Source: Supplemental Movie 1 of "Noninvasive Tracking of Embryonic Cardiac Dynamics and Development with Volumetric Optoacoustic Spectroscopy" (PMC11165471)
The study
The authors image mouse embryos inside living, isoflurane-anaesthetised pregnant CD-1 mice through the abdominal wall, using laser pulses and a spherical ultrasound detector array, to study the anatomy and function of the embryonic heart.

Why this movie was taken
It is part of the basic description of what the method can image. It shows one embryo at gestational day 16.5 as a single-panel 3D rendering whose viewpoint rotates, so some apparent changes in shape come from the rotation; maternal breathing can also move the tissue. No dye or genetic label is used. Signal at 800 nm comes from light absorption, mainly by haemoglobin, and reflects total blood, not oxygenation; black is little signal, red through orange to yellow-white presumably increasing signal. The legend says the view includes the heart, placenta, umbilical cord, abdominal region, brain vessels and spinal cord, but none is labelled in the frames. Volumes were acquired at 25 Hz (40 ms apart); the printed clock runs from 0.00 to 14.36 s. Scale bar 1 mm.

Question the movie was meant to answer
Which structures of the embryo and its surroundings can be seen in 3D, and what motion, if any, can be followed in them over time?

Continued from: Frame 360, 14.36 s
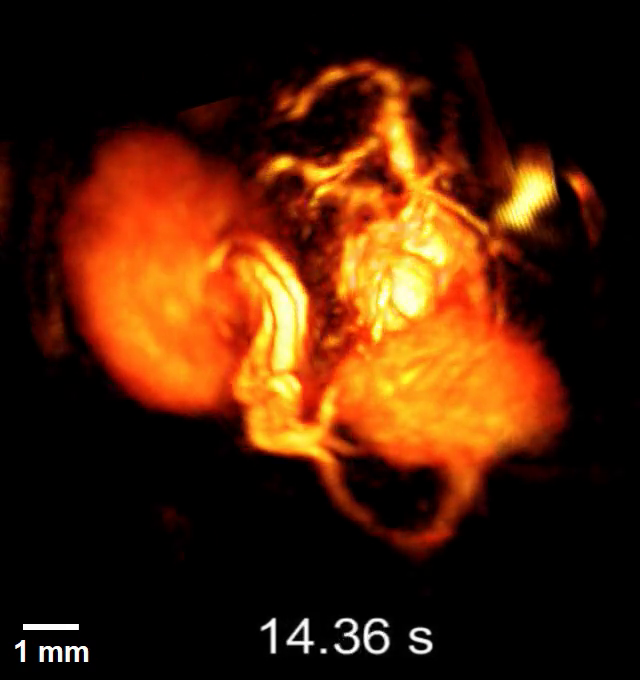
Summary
The embryo's heart drives blood around its own body and through the placenta, where exchange with maternal blood takes place. Haemoglobin makes this circuit visible. The heart beats steadily, seen from 0.00 to about 8.1 s and again from about 11.9 s to the end. In the first 4 s and the last 2.5 s, a probable ventricle beside the liver and an atrial lobe toward the neck fill in alternation. At 5.48-8.12 s a single cord-facing chamber, probably a ventricle, rounds abruptly and fades on the same beat. Fillings recur about every 0.36-0.40 s, averaging 0.38 s or close to 158 beats per minute. The atrial lobe collapses within one volume as the ventricle becomes full (0.52, 0.92, 13.44 and 14.20 s), which suggests atrial contraction tops it up.

The cord strands stay connected without a clear pulse, and at the belly they part toward the liver and into a lower-body arc. Embryo and placenta are jerked by roughly 0.2 mm eight times (near 1.48, 3.48, 5.24, 6.96, 8.80, 10.96, 12.48 and 14.28 s), about every 1.8 s, probably by maternal breaths at some 33 per minute. The placenta's apparent thinning (4.80 s, 12.92 s) and broadening are rotation. The view makes one full turn, and the anatomy at the end matches the start, as expected over 14 s.

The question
The movie answers it largely. The heart, placenta, cord and a probable liver can be recognised in 3D from shape and connections, best at 0.00, 7.32, 12.92 and 14.36 s. Branching vessels toward the head are clear and lie where the legend's brain vessels should, but I cannot confirm which supply the brain. The spinal cord is not identifiable; the long dorsal vessel I read as aorta could instead be a spinal vessel or a vein.

Two motions can be followed and told apart by their rhythm. Chamber filling repeats every 0.38 s and reverses while neighbouring organs turn smoothly; the breathing jerk comes about five times less often and carries embryo and placenta together. Chamber filling is lost when the placenta covers the heart (about 8.2-11.5 s) and hard to read when an intense superficial spot overlies it (about 4.2-5 s). Valves, flow direction and vessel pulsation are not resolved.

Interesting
1. The heart runs at about 158 beats per minute without a missed beat wherever it can be seen, and maternal breaths do not reset it. Ultrasound under isoflurane gave about 148 at day 14.5 and 206 at day 17.5 (PMC3951091), so this rate lies between them, toward the slower end. Maternal isoflurane, cooling or reduced oxygen supply could still slow it. I am sure of the rhythm, but not of the cause. Varying anaesthetic dose and maternal temperature, with Doppler ultrasound as a check, would test this.

2. The atrial lobe empties just as the ventricle becomes full, after only partial earlier filling. This could mean filling depends heavily on atrial contraction, as Doppler shows in mouse fetuses, where the early-to-atrial wave ratio was still only 0.44 at day 17.5 (PMC3951091). Confidence is moderate: the step repeats over many beats, but chamber identities are inferred and each step spans one 40 ms interval. Fixed-view chamber volume curves, with Doppler recording of early and atrial inflow waves, would test it.

3. The cord shows two, perhaps three strands, and short tortuous vessels run beside the umbilicus. Mouse cords carry one artery and one vein (PMC11137303), so an extra strand could be a persisting vitelline vessel, although the rounded end merging with the cord by 14.36 s favours a loop. Confidence is low. Multiwavelength oxygenation imaging could help separate umbilical artery from vein; tracing the same embryo's vessels by micro-CT or histology would settle the count.

